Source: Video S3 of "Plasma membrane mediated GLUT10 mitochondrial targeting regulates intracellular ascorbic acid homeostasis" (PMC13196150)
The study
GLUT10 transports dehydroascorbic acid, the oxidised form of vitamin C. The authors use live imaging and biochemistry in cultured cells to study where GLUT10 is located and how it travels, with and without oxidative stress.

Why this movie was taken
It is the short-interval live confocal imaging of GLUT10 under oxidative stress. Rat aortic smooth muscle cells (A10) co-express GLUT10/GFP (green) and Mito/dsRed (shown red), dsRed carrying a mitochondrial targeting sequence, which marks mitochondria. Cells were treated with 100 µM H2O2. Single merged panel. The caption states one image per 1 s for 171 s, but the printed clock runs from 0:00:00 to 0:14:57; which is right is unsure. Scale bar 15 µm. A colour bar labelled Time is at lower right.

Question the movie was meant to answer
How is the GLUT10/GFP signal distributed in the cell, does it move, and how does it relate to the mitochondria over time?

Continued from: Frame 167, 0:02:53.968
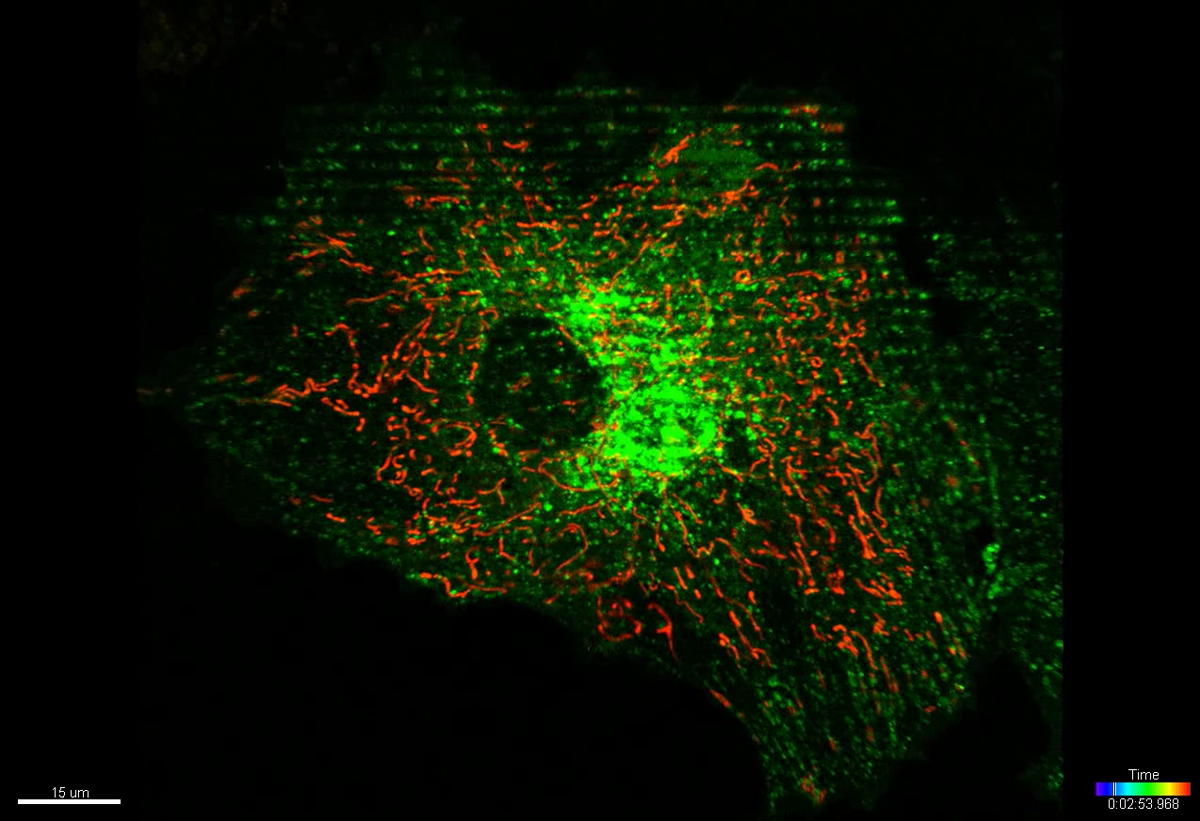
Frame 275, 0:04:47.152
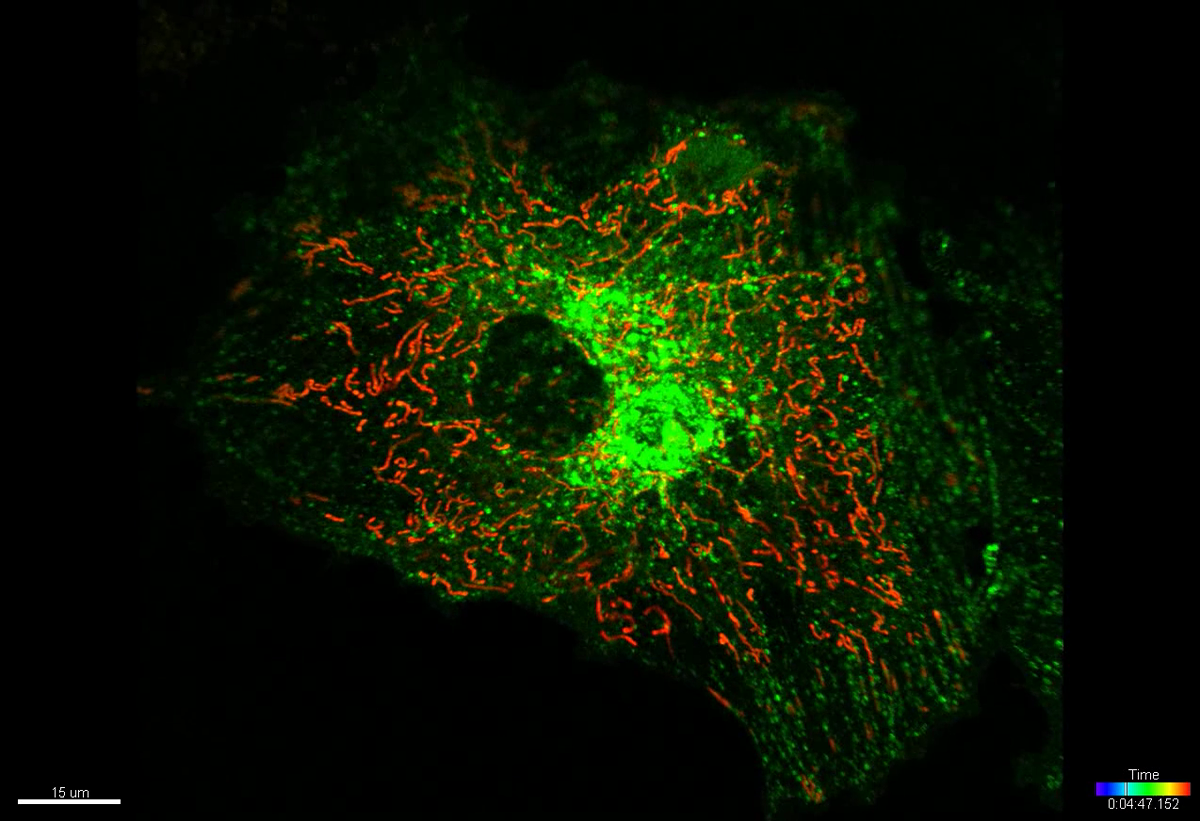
The cell keeps its GLUT10 store beside the nucleus for nearly two more minutes of peroxide, while smaller structures around it slowly rearrange. The false rows at the margin are gone within about 2 s. Focus first drops toward the substrate until about 3:00, then climbs, so marginal puncta blur and the nuclear outline sharpens.

The rounded cluster and its bright core persist, but the GLUT10 bridge to the smaller lobe looks more granular by the end. Membrane turnover or a slight focus shift could do this. Below the cluster, a short GLUT10-rich strand, perhaps a tubule or aligned vesicles, stays in place for over a minute.

A few GLUT10 carriers do travel. Near 3:25 one spot creeps about 1.8 µm in 10 s while staying over a mitochondrial tubule, and near 4:30 another runs about 5.8 µm outward in 10 s, passing between mitochondria without stopping. Motors on microtubules probably pull both, so closeness to a mitochondrion need not mean docking.

Mitochondria remain rods and curved tubules. The edge coil loosens and the loop below the cluster becomes hard to recognise, through bending or focus. GLUT10 still lies mostly between mitochondria, with no clear recruitment.

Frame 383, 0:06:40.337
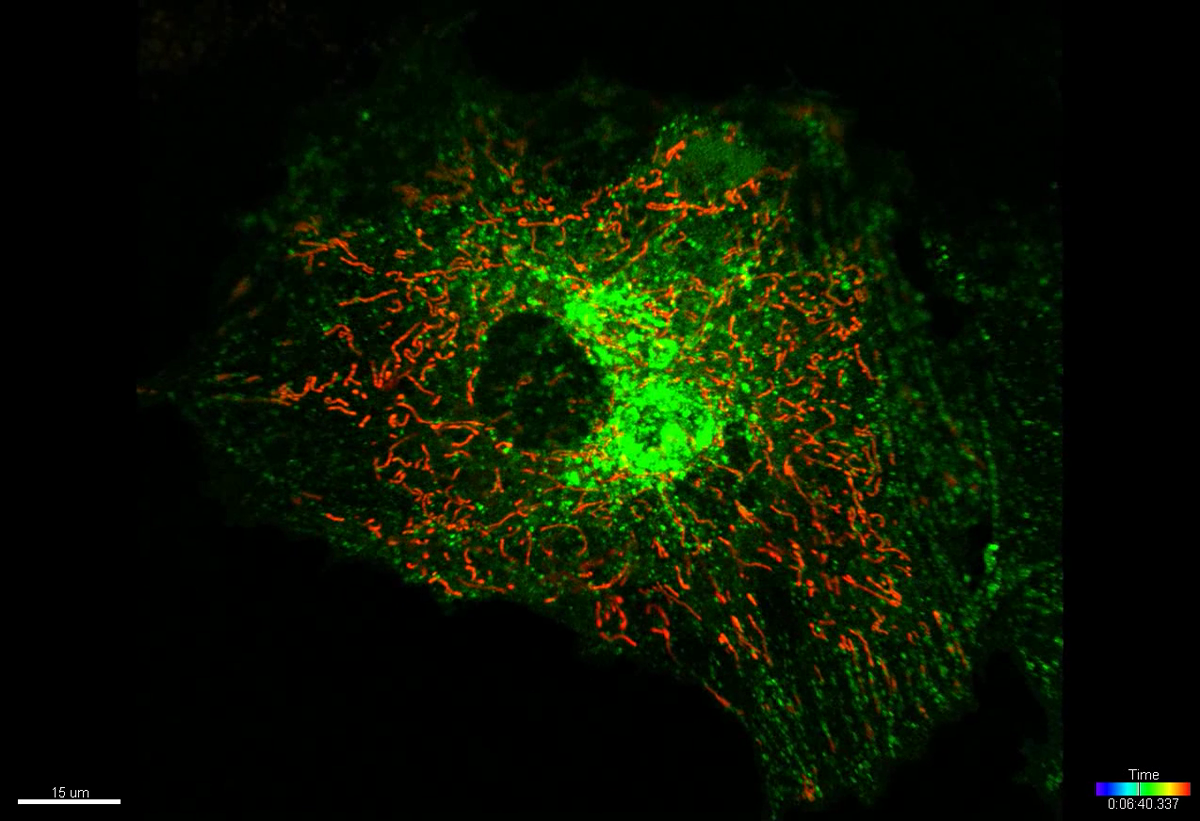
The cell keeps most of its GLUT10 beside the nucleus for nearly two more minutes of peroxide, while its mitochondria bend and shift. The nuclear outline stays fairly sharp throughout, so focus explains less of the change than before.

Mitochondria below the cluster gradually trace clear arcs and near-loops again, and a continuous tubule becomes easier to follow toward the nucleus opposite the cluster. Sliding along microtubules probably contributes, though these thin tubules can also enter or leave the plane. The edge coil changes shape but persists. The network still shows no sustained fragmentation.

The GLUT10 cluster keeps its position, but its rim becomes less even and the bridge to the smaller lobe stays granular. The short strand below it fades into the surrounding puncta by the end, so it was probably a transient tubule or row of vesicles. One bright GLUT10 spot beyond the smaller lobe stays beside a mitochondrion for about the last minute, suggesting lasting proximity, perhaps tethering, but not transfer. Most puncta remain between mitochondria.

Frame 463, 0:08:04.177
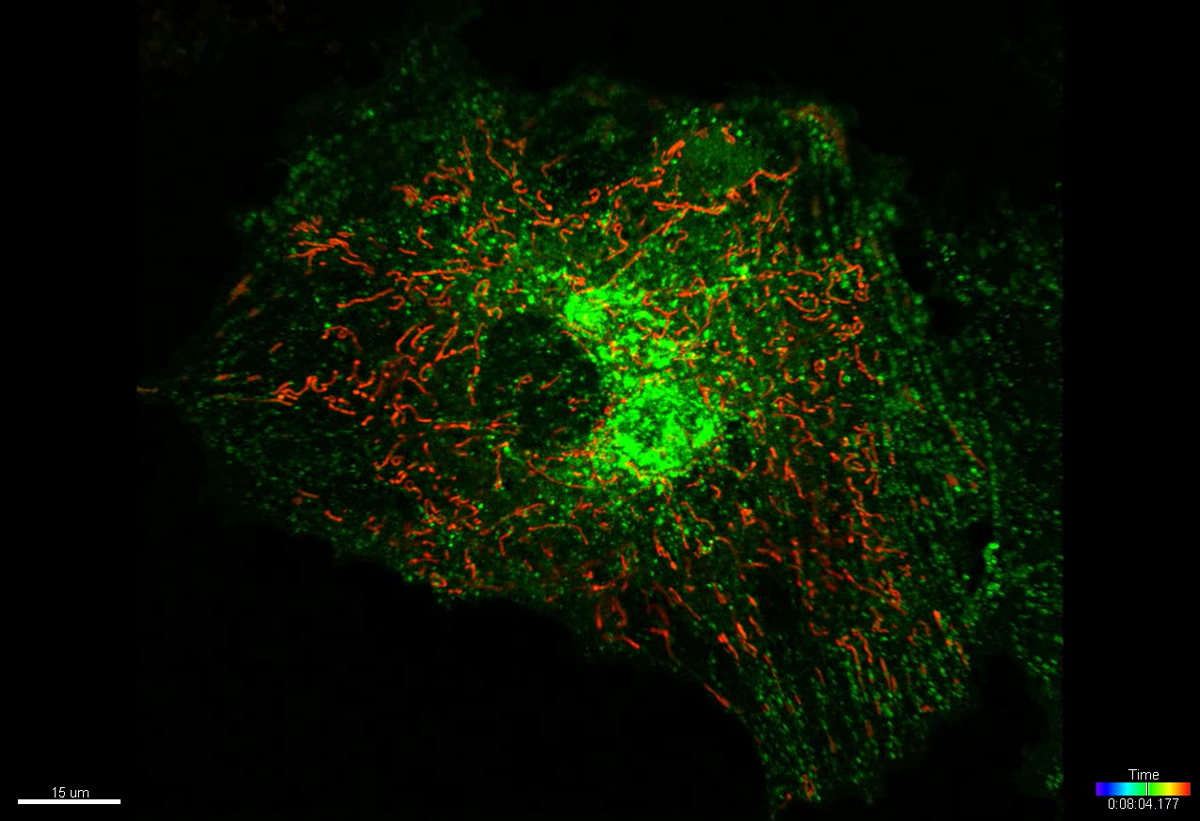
The cell keeps its GLUT10 store in place through another 84 s of peroxide. For about 70 s the juxtanuclear cluster, its smaller lobe and the neighbouring gap hold position. In the last 15 s or so the cluster dims into grains while puncta sharpen under the nucleus, at the margin and in the neighbour. That joint change again fits focus dropping to the basal layer, not GLUT10 export.

The long, straight mitochondrial tubule beyond the smaller lobe and the short rod at the nuclear edge opposite it were both there before this interval and stay, so extended mitochondria survive. The near-loops below the cluster become less distinct, leaving arcs and shorter pieces, but tubules leaving the plane could look the same as fission.

Small GLUT10 carriers leave the cluster region along this fan of tubules. One near 7:50 runs about 3.7 µm outward in 10 s, parallel to a mitochondrial tubule but clear of it, as a motor on a neighbouring microtubule would carry it. Other puncta still lie mainly between mitochondria, with no visible wave of recruitment.

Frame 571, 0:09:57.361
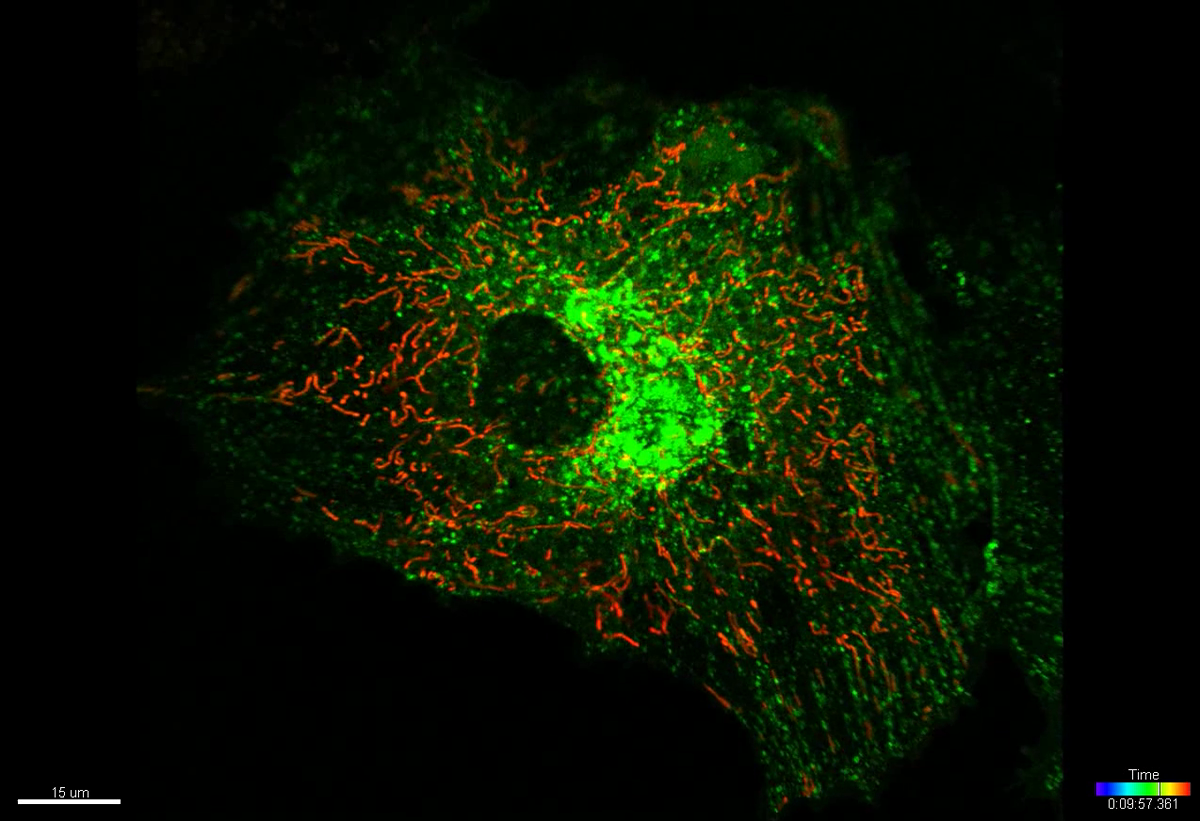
The cell sends a GLUT10 carrier on an outing while its store beside the nucleus stays put. By about 8:42 the cluster is bright again and the nuclear outline sharp as focus rises, with one brief dip near 9:10, so the earlier dimming was not export.

In the cytoplasm between the nucleus and the lower edge, a bright GLUT10 structure rests at the tip of a mitochondrion until about 9:02. It then moves about 7 µm toward the cluster side in 25 s, at roughly 0.45 µm/s for the first 12 s, reverses, and is back within about 1 µm of the same tip by 9:51. Such a straight run and reversal is what opposing motors on a microtubule produce. It shows that a carrier can leave a mitochondrion and return, but not that GLUT10 crosses into it.

Around the smaller lobe, GLUT10 structures look coarser than the basal puncta, probably endosomes or other carriers near the cell centre. The cluster's rim becomes more ragged and its bridge fuller, suggesting local remodelling with little net loss. Mitochondria remain rods and curved tubules, and the slight extra overlap around the lobe fits crowding as well as recruitment.

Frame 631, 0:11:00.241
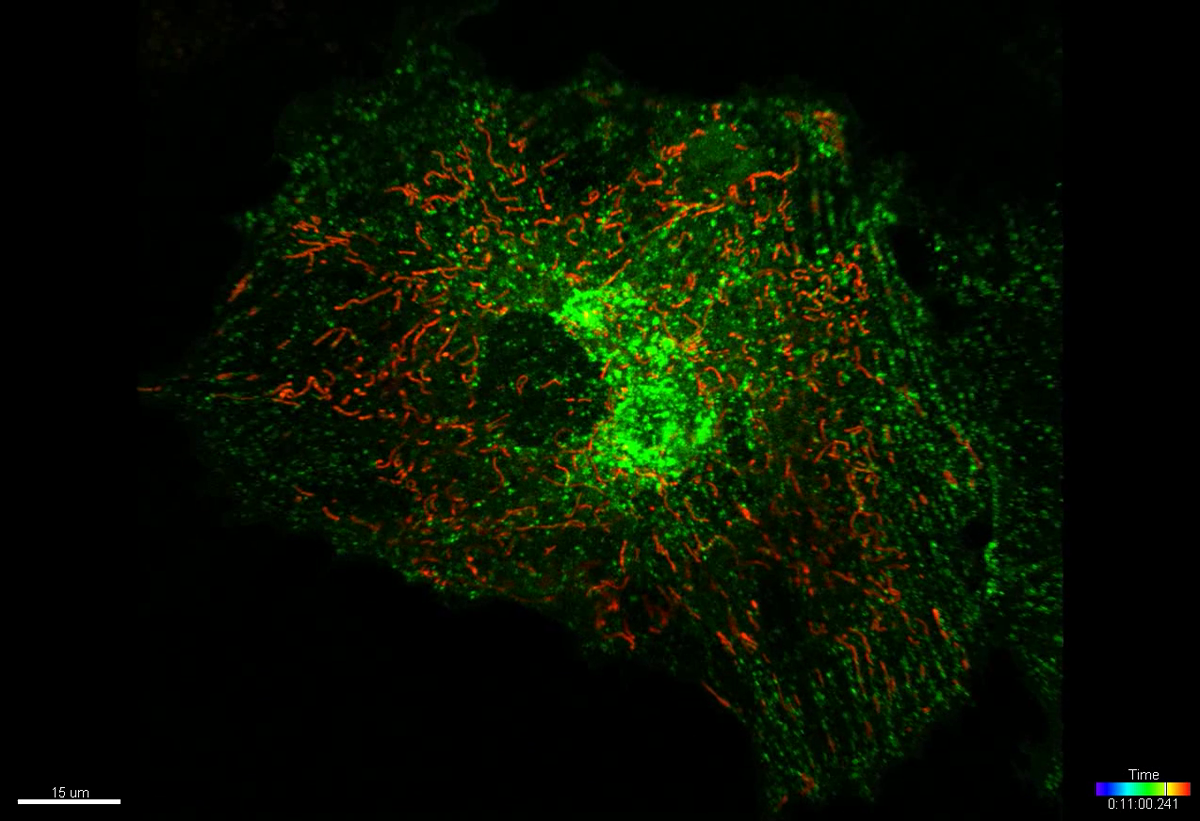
The cell keeps its GLUT10 store beside the nucleus for another minute of peroxide, with no visible net export. For about 50 s the cluster and smaller lobe hold position, though the cluster's interior grows more granular, probably from membrane turnover or slight focus drift. In the last 10 s the cluster dims while puncta sharpen in the margin, in the neighbour and under the nucleus, so focus has again dropped. The gap beside the cluster fades with it, suggesting that this possible vacuole lies above the basal layer.

Overlap around the lobe also falls, again favouring stacked organelles over recruitment. The long mitochondrial tubule beyond the lobe persists, so at least some extended mitochondria survive. The small mitochondrial ring under the nucleus is still there, stretched into a closed teardrop, so it has kept its loop since the start. A second, larger tubule near the nuclear border curls into a nearly closed ring about 3 µm across, which bending alone could produce.

At the margin past the smooth patch, GLUT10 outlines lasting dark stripes, probably stress fibres that exclude vesicles.

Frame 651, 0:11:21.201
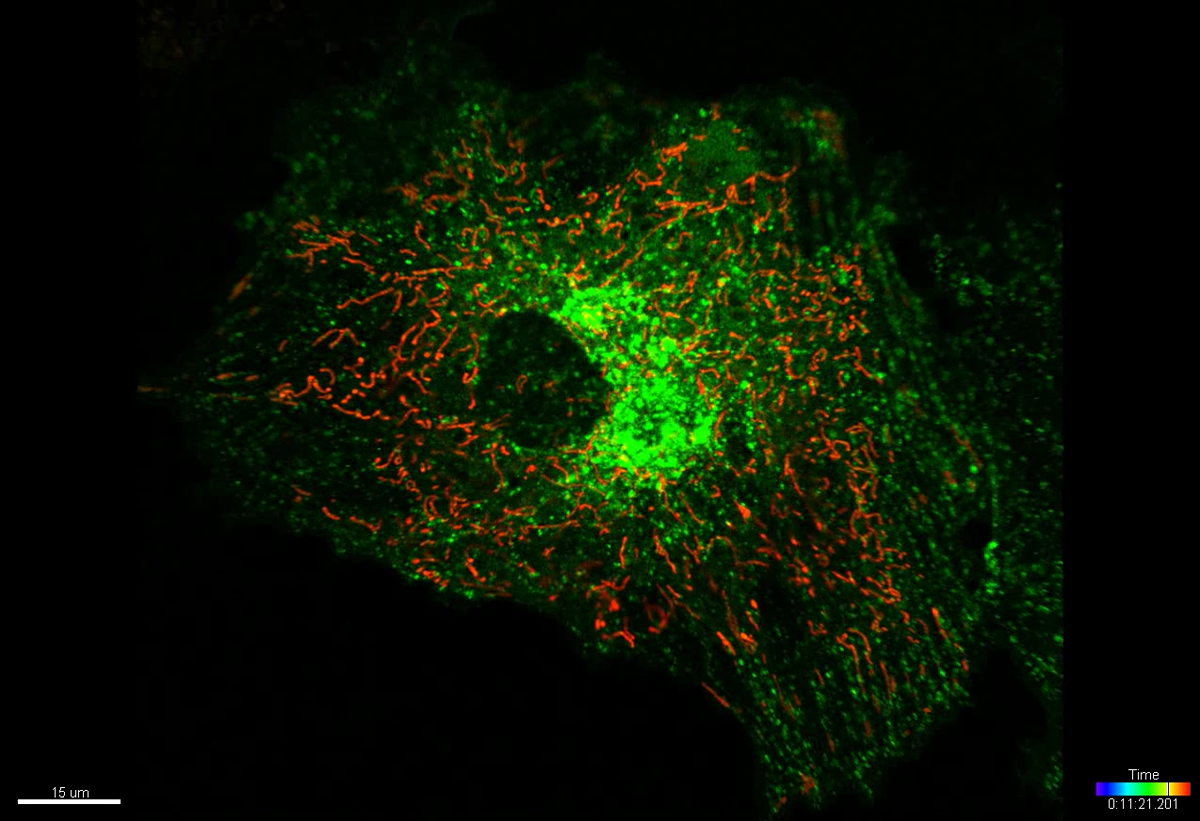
The cell appears to keep its GLUT10 store and mitochondrial network in place for another 21 s while focus climbs gradually back from the basal layer. The juxtanuclear cluster brightens and the nucleus becomes a sharp dark oval, while puncta fade together beneath it, in the outer margins and in the neighbour. GLUT10 drawn inward would not fade in both cells at once.

The dark gap beside the cluster returns, strengthening the case that this possible vacuole lies above the basal layer. The teardrop-shaped ring under the nucleus dims but stays closed, so it is probably a stable mitochondrion. The larger near-ring by the nuclear border fades to an arc, as the part nearest the substrate leaves the plane. Beyond the smaller lobe, the long mitochondrial tubule fades along its straight inner part while its outer part stays clear, probably because it slopes through the focal plane; fission is not needed to explain this.

More GLUT10 spots overlap mitochondria around the lobe, but the overlap again rises with focus, favouring crowding over recruitment. No delivery can be followed.

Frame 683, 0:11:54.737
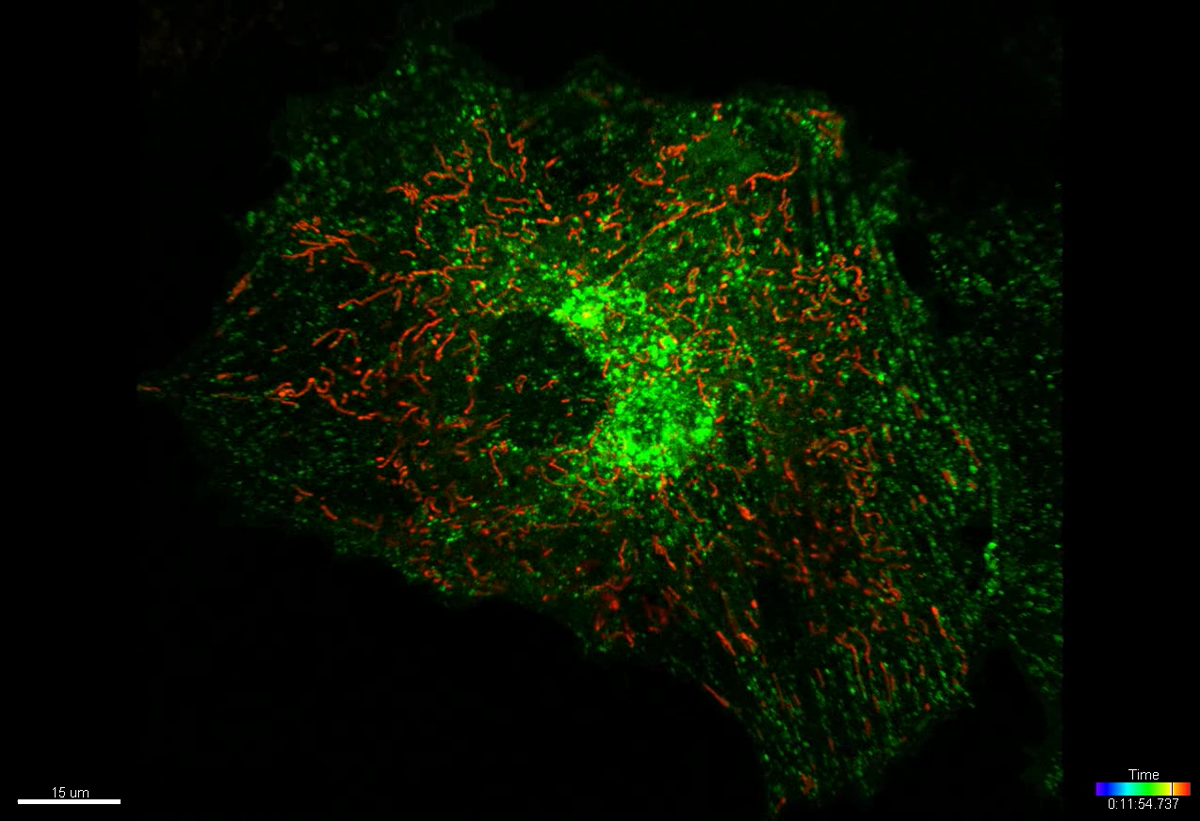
The cell keeps its GLUT10 store beside the nucleus through another 33 s of peroxide, with no visible net export. For about 27 s the juxtanuclear cluster and its lobe stay bright against a sharp nuclear edge, while their internal grain shifts slightly, as membrane turnover or small focus changes could do. In the last 6 s or so the cluster dims and puncta sharpen in the margins and the neighbour together, so focus has again dropped toward the substrate.

The long mitochondrial tubule beyond the lobe regains its straight inner part by about 11 min 38 s, before that drop. Its return supports the view that the tubule had partly left the plane rather than divided. The mitochondrial coil at the lower edge blurs as the plane falls, so it probably sits above the basal layer; some of its earlier loosening may have been focus.

The ring under the nucleus persists. In the stretched margin one GLUT10 punctum runs about 3.5 µm outward in 10 s near 11:24, parallel to the mitochondrial rods there, so both probably follow the same cytoskeletal tracks. Overlap with mitochondria remains scattered, with no delivery.

